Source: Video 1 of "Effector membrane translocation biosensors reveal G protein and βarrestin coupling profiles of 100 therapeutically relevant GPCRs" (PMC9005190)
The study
The authors build luminescence biosensors that monitor activation of individual G protein subtypes by unmodified receptors, and profile 100 human receptors with them, mostly in plate-reader assays.

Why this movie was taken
It tests the Gq/11 sensor by live imaging. HEK293 cells express the angiotensin receptor AT1, Gαq, the Gq-binding domain of p63-RhoGEF fused to the luciferase RlucII (energy donor), and rGFP-CAAX, a fluorescent acceptor targeted to the plasma membrane. BRET depends on donor and acceptor being close together. Colour gives the BRET ratio (acceptor/total photon counts, 0 to 0.8; low is black/purple to blue, high is red/white); brightness gives total luminescence. Angiotensin II (100 nM) is added during imaging; the printed clock (h:min:s) starts at -00:01:40, and zero is presumably the addition, though this is not stated. One image per 20 s, 60x objective, photon-counting camera. Scale bar 10 µm.

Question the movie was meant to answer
Does the BRET signal of this sensor change after angiotensin II, and if so when and where in the cell?

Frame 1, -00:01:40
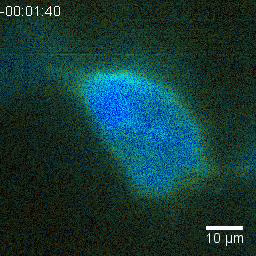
This HEK293 cell carries a reporter for one step of angiotensin signalling: recruitment of an effector by active Gq. When angiotensin II binds AT1, the receptor makes Gαq exchange GDP for GTP. From other work, Gαq-GTP stays largely at the plasma membrane and binds effectors such as phospholipase Cβ and p63-RhoGEF. Here only the Gq-binding domain of p63-RhoGEF is present, fused to RlucII. It is expected to be mostly cytosolic until active Gαq captures it, as are p63-RhoGEF forms that lack the N-terminal membrane anchor (PMC5105084). Capture should bring the donor close to rGFP-CAAX on the inner membrane face and raise BRET there; the hormone will test this.

The system now looks like an unstimulated one, with most donor away from the acceptor. Luminescence fills the whole cell body, and the ratio is low throughout, lowest in the brightest region near one end, where donor is probably abundant or the cell is thicker. The ratio looks modestly higher along the periphery, but the faint light around the cell has a higher ratio still and mixes into its dim edge, so much of this may not be signalling. Chance donor-acceptor proximity or some basal Gq activity, which overexpressed AT1 and Gαq might favour, could add to it; one frame cannot separate them. Neighbouring cells glow only faintly, probably because they express less donor or lie out of focus.

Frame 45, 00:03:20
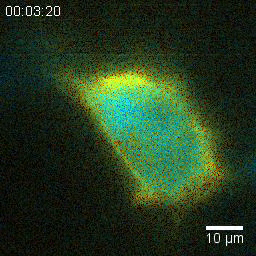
Angiotensin II is now driving the cell's Gq pathway, and active Gαq is probably capturing the p63-RhoGEF domain at the plasma membrane. The BRET ratio shows no rise in the 100 s before zero, is already higher in the first image afterwards, at 20 s, and keeps climbing to 3:20, which supports zero as the time of addition. The entire rim responds, about half of its rise coming within the first 60-80 s, most brightly in a cap at one end, where membrane may be folded or richer in acceptor. Luminescence also becomes more concentrated at the edge, as expected if donor itself moves there from the cytosol. The end opposite the cap gains about 4 µm of visible outline, probably as recruited donor lights up thin margins, though spreading is possible.

The interior ratio rises less and slightly later than the rim. Membrane above and below the focal plane probably contributes, so this need not mean Gq activity inside the cell; the donor-rich region stays lowest.

In HeLa cells, cytosolic p63-RhoGEF moves to the membrane within seconds of Gq activation (PMC5105084). The slower climb here may reflect hormone mixing and gradual accumulation of Gαq-effector complexes. No decline is visible, so activation still outpaces shut-off.

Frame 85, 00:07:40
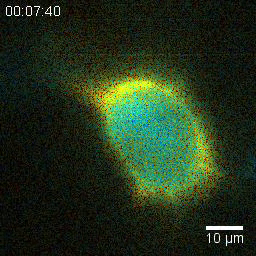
Gq signalling in this cell is now sustained rather than passing: the membrane ratio stops climbing at about 3:20, sags very slightly until about 6 minutes, and is back near its 3:20 level by 7:40. Formation of Gαq-effector complexes is probably nearing balance with their loss. AT1 is internalised after angiotensin II in HEK293 cells (PMC4942582), yet no lasting decline appears here. Abundant receptor and Gαq could sustain the signal. The bound p63-RhoGEF domain may itself slow shut-off, because p63-RhoGEF competes with PLCβ for active Gαq (PMC7599897), and PLCβ speeds GTP hydrolysis.

The interior follows the same pattern, with a small dip and then a renewed rise from about 6 minutes that has just begun. Further donor leaving the cytosol would do this, though a change in cell thickness could contribute.

The cell also pulls in the end bearing the cap from about 4 minutes, by roughly 5 µm, leaving a faint taper while the opposite end moves in by only about 1.5 µm, so drift is unlikely. Gq-driven calcium or Rho-dependent myosin contraction could cause this, but spontaneous retraction cannot be excluded. Membrane gathering there may partly explain the brighter corner.

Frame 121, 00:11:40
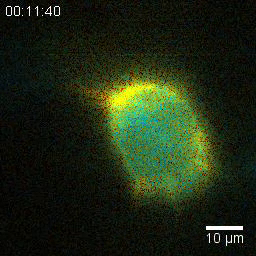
Gq signalling persists to almost 12 minutes without visible shut-off, and the clearest change is now inside the outline: the interior ratio rises steadily while the rim's BRET ratio stays near its plateau. Slow depletion of free cytosolic donor would raise the interior ratio, because membrane complexes above and below then make up more of the light; rounding, which adds such membrane, could do the same.

The cap becomes narrower and stands out more strongly from the interior, with only a small rise in ratio. That points to more donor-acceptor pairs packed into one place, probably by membrane gathering, rather than locally stronger Gq activation.

The retraction continues gradually: the cap end withdraws another 3 µm, leaving a thin, faint process, and the opposite end pulls in by nearly 2 µm and becomes blunter, so the cell is shortening and rounding. Sustained contractility could do this, but the movie has no untreated control.

The rest of the cell looks dimmer, but brightness appears to be scaled to the brightest part of each image, so a brightening cap alone could produce this. No discrete high-BRET spots appear inside, so this view gives no clear sign of Gq signalling from endosomes, although small ones could be missed.

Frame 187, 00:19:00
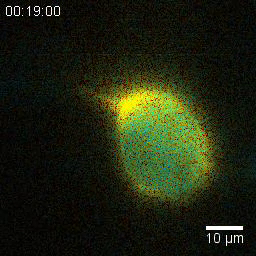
Gq signalling in this cell remains on at 19 minutes, with no sign of net shut-off: the rim holds its high BRET ratio and the cap stays brightest. Gαq activation therefore still matches or exceeds deactivation, although the p63-RhoGEF domain may be prolonging the active state by holding on to Gαq-GTP.

The slow change is still in the interior, whose ratio goes on rising, most clearly in a broad zone beside the cap, while the low-ratio region near the cap fades. Continued capture of cytosolic donor would do this, but so would rounding that brings more out-of-focus membrane over the cell body. Internalised acceptor-bearing membrane is possible too, yet no distinct vesicle-like spots appear.

The cell keeps rounding: the cap end withdraws another 2-3 µm, its thin process persists though faint, and the angular opposite end becomes a smooth curve. The far end hardly moves, so this is a shortening of the cell rather than whole-cell movement. Sustained contractility or weakening adhesion could explain the rounding, but neither is measured here.

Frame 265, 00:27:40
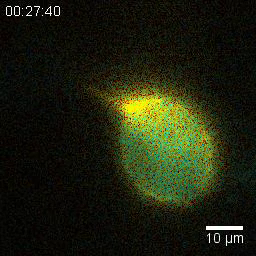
Gq signalling in this cell stays on to nearly 28 minutes: the rim keeps its high BRET ratio and the cap stays brightest, so any desensitization of AT1 is still not producing a net loss of Gαq-effector complexes in this overexpressing cell.

What changes is where the complexes lie. The cap gradually flattens from the corner along the adjoining edge, and a high-ratio zone broadens from it into the cell body. Membrane folding or tilting over the cell as it changes shape would probably do this. Internalised membrane carrying the complexes is possible, but no separate spots appear. The ratio at the far end has stopped rising, so capture of free donor there has probably neared its limit.

Retraction has largely slowed: the cap side moves inward by about 2 µm, mostly before 25 minutes, while the opposite end moves outward by about 1.5 µm, suggesting displacement more than shrinkage. The thin process persists and probably still tethers the cell.

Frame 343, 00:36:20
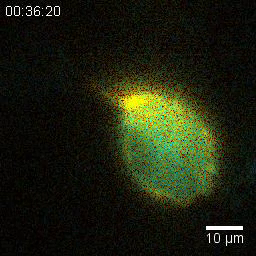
Gq signalling stays near its plateau to 36 minutes: the rim and cap keep high BRET ratios, and the low-ratio interior changes little. The ratio is highest at about 30 minutes and slips very slightly near the cap after that, by only a few percent of the earlier gain. Active Gαq therefore still holds the p63-RhoGEF domain at the membrane, with formation and loss of complexes probably near balance. Sequestration of Gαq-GTP by that domain could still be hiding desensitization of AT1, so a lasting signal need not mean the receptor remains fully active.

The flattened cap becomes shorter and thicker by about 32 minutes, sitting at the base of the thin process without clearly shrinking. Its ratio hardly changes, which again favours moving or refolding membrane over a local burst of Gq activation. The broader high-ratio zone beside it persists without separate spots, so overlying membrane remains a likelier source than endosomes.

Retraction has essentially stopped: the cap end shifts slightly outward, and the process still probably tethers it, though more faintly.

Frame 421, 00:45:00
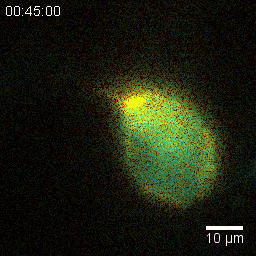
The cell's Gq signal is still on at 45 minutes and has changed little over this interval. The cap and the zone beside it keep a high BRET ratio, so complexes of active Gαq and the p63-RhoGEF domain are still forming almost as fast as they are lost, or are simply long-lived. The sensor cannot tell continuing AT1 activity from slow release of Gαq-GTP by the domain; adding an AT1 antagonist and timing the decay would help. In HeLa cells, blocking the histamine receptor sends cytosolic p63-RhoGEF back off the membrane (PMC5105084), so binding itself can reverse.

The rim away from the cap loses a little ratio, under a tenth of its earlier gain, and the interior drifts down by a similar small amount. A slight net loss of complexes would do this, but a change of focus or shape cannot be excluded at this size.

The cap stays compact at the base of the process, with no separate spots entering the cell body. The outline barely moves and the process only becomes fainter, so the earlier retraction has settled into a stable, rounded shape.

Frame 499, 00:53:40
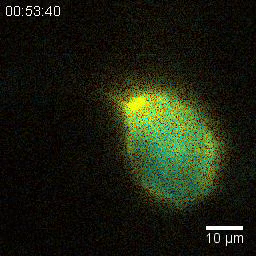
The cell's Gq signal is still on almost 54 minutes after the presumed angiotensin II addition. The cap and rim keep a high BRET ratio, so the p63-RhoGEF domain probably remains bound to active Gαq at the membrane. The rim still stands slightly above the lower-ratio interior along the far end and the flank below the cap.

The ratio is nevertheless drifting down slowly, in the interior most clearly and at the rim too. Pixel-to-pixel scatter is growing, as expected from fewer photons as luciferase substrate runs down, but scatter alone should not lower the average, and the surrounding background has a higher ratio than the cell, so it would not do so either. A little donor returning to the cytosol as some Gαq is deactivated would fit; slow changes in how membrane overlies the cell body could also contribute. Most of the response remains.

The cell's shape is nearly stable: the cap end and the flank below it draw in by about 1-1.5 µm and the flank straightens, while the faint process persists. The cap stays compact and no separate spots appear inside, so the sustained signal still looks plasma-membrane based.

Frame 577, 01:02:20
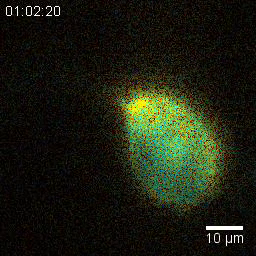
The cell's Gq signal is still on about an hour after the presumed angiotensin II addition: the cap keeps a high BRET ratio, and the cell body still grades from a higher ratio near the cap to a lower one toward the far end. Complexes of active Gαq and the p63-RhoGEF domain therefore persist. The ratio continues its slow slide, mainly in and beside the cap, so a small net loss of complexes is likely but well short of shut-off.

The main change is at the cap, whose bright core gradually shrinks by about a quarter and becomes grainier, with a small fall in ratio. Fewer donor-acceptor pairs are probably in view there, perhaps because gathered membrane is loosening or leaving focus, together with some deactivation of Gαq, which should lower the ratio as seen. Substrate depletion explains the graininess, but not a lower ratio.

The cap side draws in by another 1 µm or so while the far end hardly moves. The process is now barely detectable, which could be fading signal rather than detachment.

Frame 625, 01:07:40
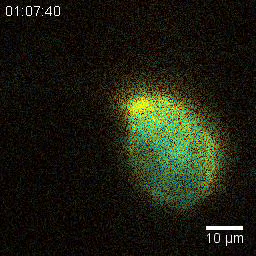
The cell's Gq signal is still on at nearly 68 minutes and hardly changes over these five minutes. The cap keeps its high BRET ratio, and the ratio still falls gradually toward the opposite end, so complexes of active Gαq and the p63-RhoGEF domain are probably long-lived or still being replaced. The cap's core fluctuates in extent without continuing to shrink, and the earlier slow slide in ratio pauses.

The cell body becomes grainier, most clearly on the low-ratio flank, without a matching fall in ratio. Dwindling luciferase substrate explains this more simply than Gαq deactivation, which should release donor to the cytosol and lower the membrane ratio; a very small decline could still be lost in photon noise.

The rounded outline holds and no distinct spots appear inside. At the end the ratio sits about a tenth to a fifth of the earlier gain below its peak near 30 minutes. The movie therefore shows a lasting, mainly peripheral response with slight late decay, but cannot tell whether AT1 itself remains active.

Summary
Angiotensin II binding to AT1 makes Gαq exchange GDP for GTP. Active Gαq then captures the p63-RhoGEF domain, bringing RlucII close to rGFP-CAAX at the plasma membrane. In this HEK293 cell, luminescence was diffuse and its BRET ratio low until the clock's zero. The ratio was already higher at 20 s and climbed through 3:20, above all at the rim, about half of whose rise came within 60-80 s. The rim then stayed on a plateau, after a slight sag near 5-6 minutes, while the interior rose in a second, slower phase from about 6 to 20 minutes. Ratios peaked near 30 minutes and then fell slowly, by roughly a tenth to a fifth of the gain, to 67:40. Photon noise alone should not lower the average, so a small net loss of complexes is likely, though shape changes may contribute.

The cell also changed shape. Its cap end withdrew about 12-13 µm between roughly 4 and 28 minutes while the opposite end moved much less, so the long axis shortened from about 49 to 34 µm. The cell rounded and then stayed nearly stable, with 2-3 µm more withdrawal of the cap end after 48 minutes. The cap remained the brightest high-ratio site. It narrowed mostly between 8 and 19 minutes, became rounder by about 32, and was smaller from about 54. Displayed brightness appears scaled image by image, so dimming cannot be read directly; growing graininess probably reflects substrate depletion.

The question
Yes, the BRET signal rises after angiotensin II, provided zero is the addition. The absence of a rise before zero, the increase at 20 s and the strong rim at 3:20 show when; 3:20 and 11:40 best show where: around the plasma membrane, strongest in the cap. Most of the rise persists through 67:40. The movie answers the presence and main location of the change clearly, but timing only partly: imaging every 20 s and unknown mixing limit the onset. Interior increases are ambiguous because out-of-focus membrane contributes, and spots of about 1 µm are hard to detect at these photon counts, so small endosomal signals cannot be excluded. One cell without a vehicle or Gq-inhibitor control does not prove hormone or Gq specificity.

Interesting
1. Membrane signal lasts over an hour and decays only slightly, although AT1 is internalised after angiotensin II in HEK293 cells (PMC4942582). Receptors may stay active, or the p63-RhoGEF domain may slow shut-off, since p63-RhoGEF competes with PLCβ for active Gαq (PMC7599897). Persistence is clear; its cause is not. Add an AT1 antagonist at plateau and time the decay, at several donor expression levels, beside a calcium or diacylglycerol reporter. Full-length cytosolic p63-RhoGEF leaves the membrane when the histamine receptor is blocked (PMC5105084); if the domain does likewise, the plateau needs continuing receptor activity.

2. The cell retracts and rounds after the BRET rise begins, starting as the rim reaches its plateau. Gq-driven calcium or Rho signalling could raise myosin contractility. The shape change is clear, but the link to Gq is a guess. Compare vehicle, the Gq inhibitor YM-254890 and a ROCK inhibitor, with a myosin reporter.

3. The cap brightens against the cell body and narrows with little change in ratio between 8 and 19 minutes. This favours gathered or folded membrane over locally stronger Gq activation, with moderate confidence. Image a lipid-anchored marker unrelated to the sensor and an endosome marker in three dimensions: membrane gathering predicts that the lipid marker accumulates too, whereas endocytosis predicts overlap with the endosome marker.

